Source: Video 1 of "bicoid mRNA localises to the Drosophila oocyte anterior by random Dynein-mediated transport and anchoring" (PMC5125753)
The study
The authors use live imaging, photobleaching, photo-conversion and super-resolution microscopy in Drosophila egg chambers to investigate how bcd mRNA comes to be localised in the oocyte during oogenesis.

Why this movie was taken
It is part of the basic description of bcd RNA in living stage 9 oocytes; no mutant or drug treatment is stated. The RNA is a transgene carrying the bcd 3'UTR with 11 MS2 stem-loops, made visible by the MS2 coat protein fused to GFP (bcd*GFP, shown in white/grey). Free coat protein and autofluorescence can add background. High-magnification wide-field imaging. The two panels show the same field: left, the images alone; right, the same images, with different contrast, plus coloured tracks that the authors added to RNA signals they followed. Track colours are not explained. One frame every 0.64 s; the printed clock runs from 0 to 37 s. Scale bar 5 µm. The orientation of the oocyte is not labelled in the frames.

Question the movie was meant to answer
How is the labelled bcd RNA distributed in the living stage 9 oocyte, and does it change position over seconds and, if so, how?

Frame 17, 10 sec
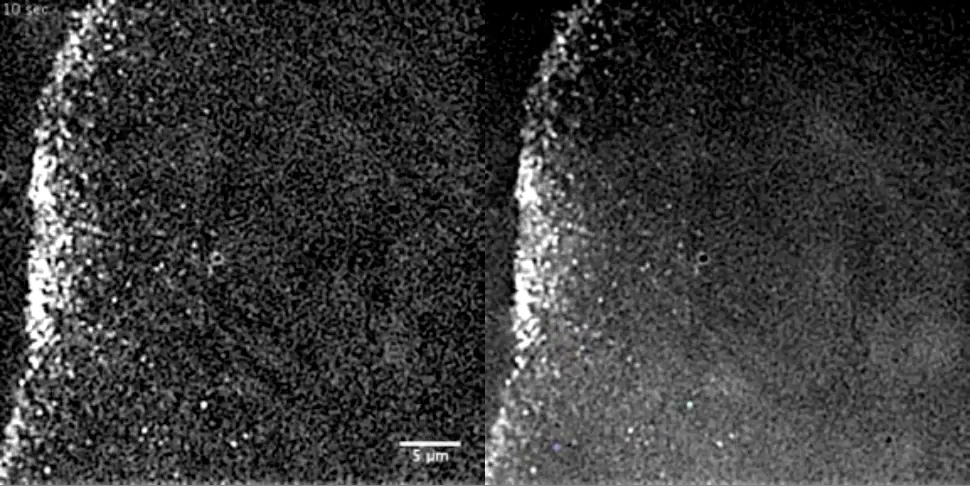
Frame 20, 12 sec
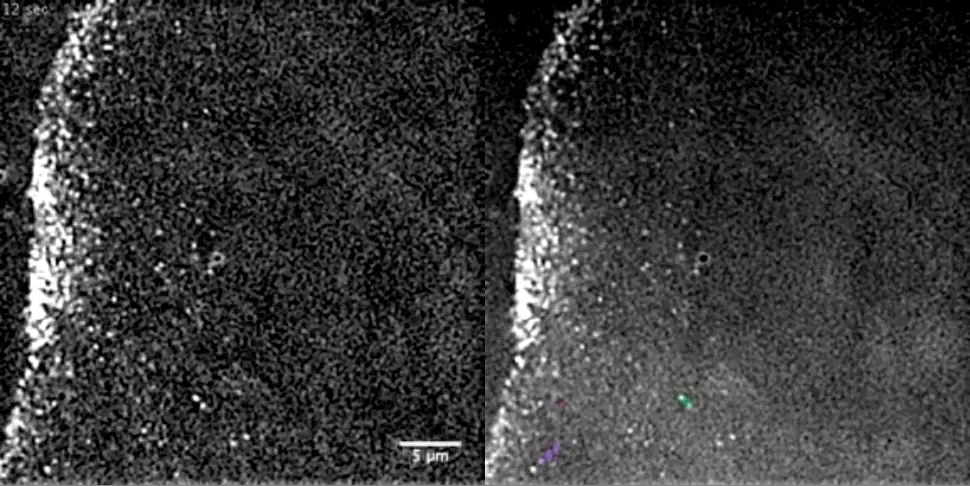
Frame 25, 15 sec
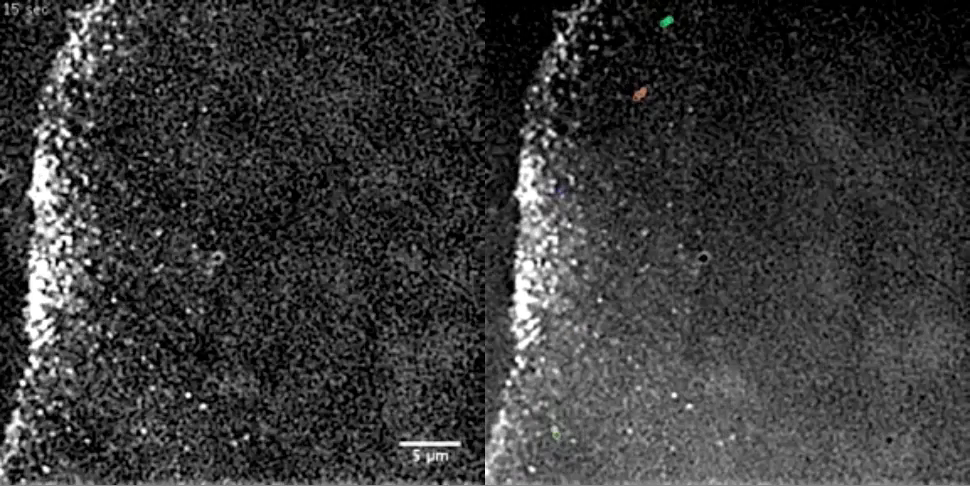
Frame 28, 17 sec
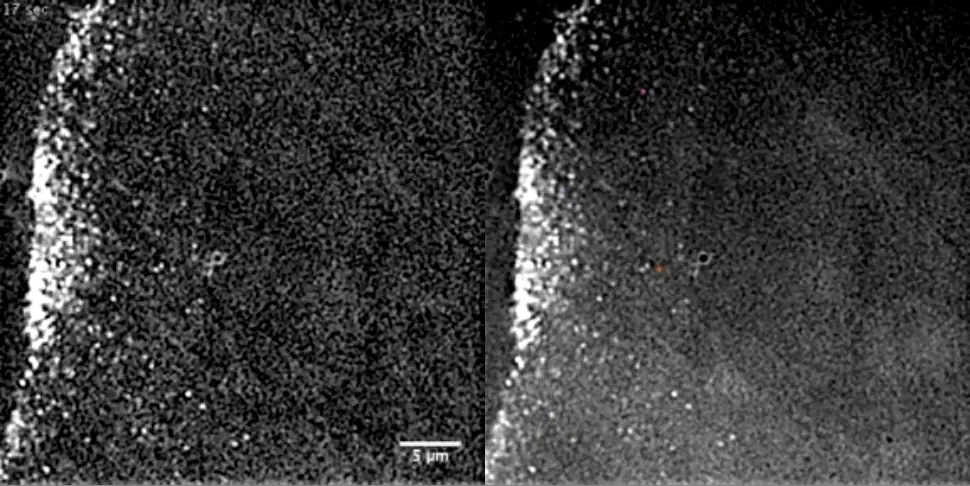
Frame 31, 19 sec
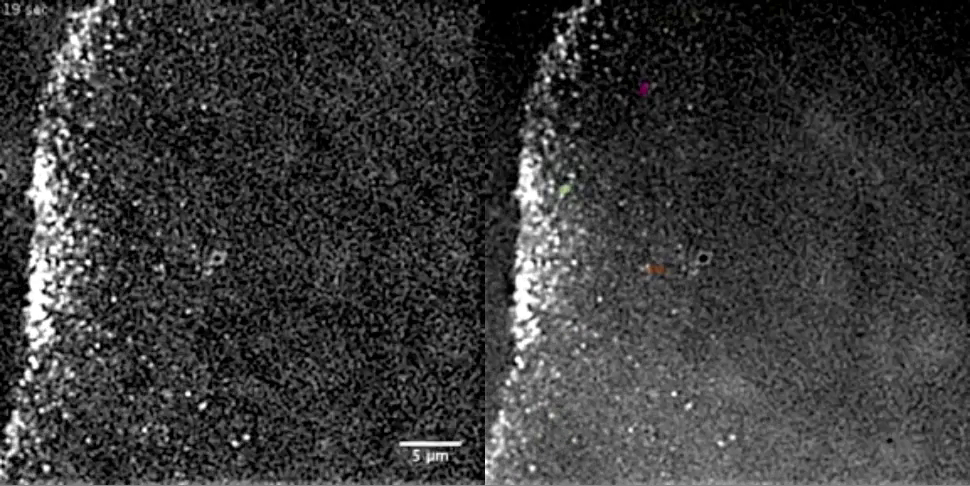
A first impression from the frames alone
Several short tracks may belong to one particle that travels about 7 µm by stop-and-go runs parallel to the margin. Seen: the authors draw separate tracks for the particle that leaves its stationary partner (about 10-13, 22, 25-26 and 30-33 s) and for the steady runner at 35-37 s. Placed end to end they lie almost on one line parallel to the margin. The first particle is lost near 33 s still moving towards the ring. The later track starts about 1.8 µm farther along that line roughly 1.3-2 s later and continues on the same heading at a similar speed. Inference: this may be one cargo with a net displacement near 7 µm in 25 s, including a hold and a partial reversal. If so, short tracks understate processivity, because pauses and focus loss cut long journeys into apparently random 1-2 µm pieces, and the cargo can travel far without approaching the margin. My notes treated the last run as a separate particle.

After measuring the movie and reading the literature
Pauses cut RNA journeys into short tracks
In a living fly egg cell, one bicoid RNA particle that the authors drew as four short tracks runs, waits, backs up and runs again for about 4 µm, and a fifth track that starts 1.9 µm farther on after 1.9 s is probably, but not certainly, the same particle.

The test that would settle the central claim could not be run: whether the particle before and after two blank frames is the same needs the raw stack or several focal planes. What follows is one particle in one movie.

A bcd particle about 13 µm from the RNA-rich margin leaves a stationary partner at frame 18. It runs, holds for about 8 s, backs up about 0.6 µm, advances, holds again and runs until it fades at frame 53. It is detected in 36 of 36 frames and moves 3.9 µm net, yet the overlay shows it as four tracks. No linking across a gap is needed for this part.

At frame 56 a runner appears 1.9 µm farther along the same heading. The implied speed, 0.99 µm/s, lies between the speeds before and after. The signal fades before and brightens after, and nothing waited at the start site. Shuffled tracks give this join in 0.2-0.3% of trials under tight rules. Joined, the journey is 7.4 µm in 26.9 s.

Several results count against it. There is no signal at the interpolated positions. A weak spot sits beside the last position in the blank frames, between the 95% and 99% null levels. The rules were chosen after the fact; the loosest raise chance to 2.3-5.3% and admit a second pair. Frame-shuffled stacks contain similar chains. The partner dims unexplained at frames 52-53. I put the join at about 70%, with two particles at 25%.

A further measurement supports part of the reader's inference. Of the deep tracks, 13 of 17 begin and 11 of 16 end where a spot persists, against 10.7% at random places, though neighbours may inflate this. Here pauses, more than focus loss, seem to divide the drawn tracks. That short tracks hide long journeys by focus loss is shown in 0 certain cases and 1 probable one.

Novelty is modest. Fig. 1C draws the pieces as separate arrows, with a double-headed one here. That one focal plane catches only segments of fast paths was printed for oskar RNA in 2008, and Video 2 contains an unbroken run of about 6 µm. What remains is one traced bcd particle that pauses twice and partly reverses, beside a published reversal rate of 1.9% and mean track distance near 1 µm. One example cannot say how far those numbers would change. Motor, microtubule and cause of the blank are untested.

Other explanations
1. Two particles on the same or parallel paths, one lost and another appearing: about 25%. For: points a and b. Against: tight-rule chance 0.2-0.3%, heading within about 1.3 degrees, residual signal at the old position when the runner is visible (f56-60 mean 1.63) below the null 90% of 1.67. That residual is slightly above the median, so it does not exclude a dim particle.
2. The late runner is noise: about 3%. For: point d. Against: authors tracked it too, and its last spot has z 6.3.
3. It is the ring-side particle that moved down in f39-47 and turned back: <2%. That one remains at (207-208,295) in f48-60.
4. It already stood at its start before 33 s: <2%. No signal there.
5. Drift, field focus jump, spliced frames: not supported.

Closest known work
PMC2585615 (opened; osk mRNA, oocyte): states that single-plane imaging follows only a segment of most fast trajectories; mean tracks 2.4 and 2.8 µm, longest in-focus movement over 10 µm; no clear 180-degree reversal in over 3000 tracks; cites switching between fast, diffusive and stationary phases in COS cells. Same: truncation of tracks, run-and-pause. Different: osk, and no single particle followed through pauses in the passages read. Left as new: one bcd particle traced through two holds and a partial reversal that the overlay splits into 4 tracks.
PMC5125753 (source, opened): draws the same pieces separately.
PMC3823658, PMC2980492 (opened by keyword): nothing relevant in the passages returned.
PMC12937800 (not opened, opening text): intermittent run-and-pause motion of cargo generally.

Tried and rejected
Ring-side runner turning back. Whole-field focus jump at f52-53. First blind chain search found 0 because its mask hid the known runner; after repair it found it, but frame shuffling gives a similar number of chains, so this search is not used as support. Brightness test for two overlapping particles at the start: unusable, both panels clip at 255. Loose joining rules: rejected, they admit a second pair and a chance rate up to 5.3%. Search on gap closing returned methods papers that I did not open.

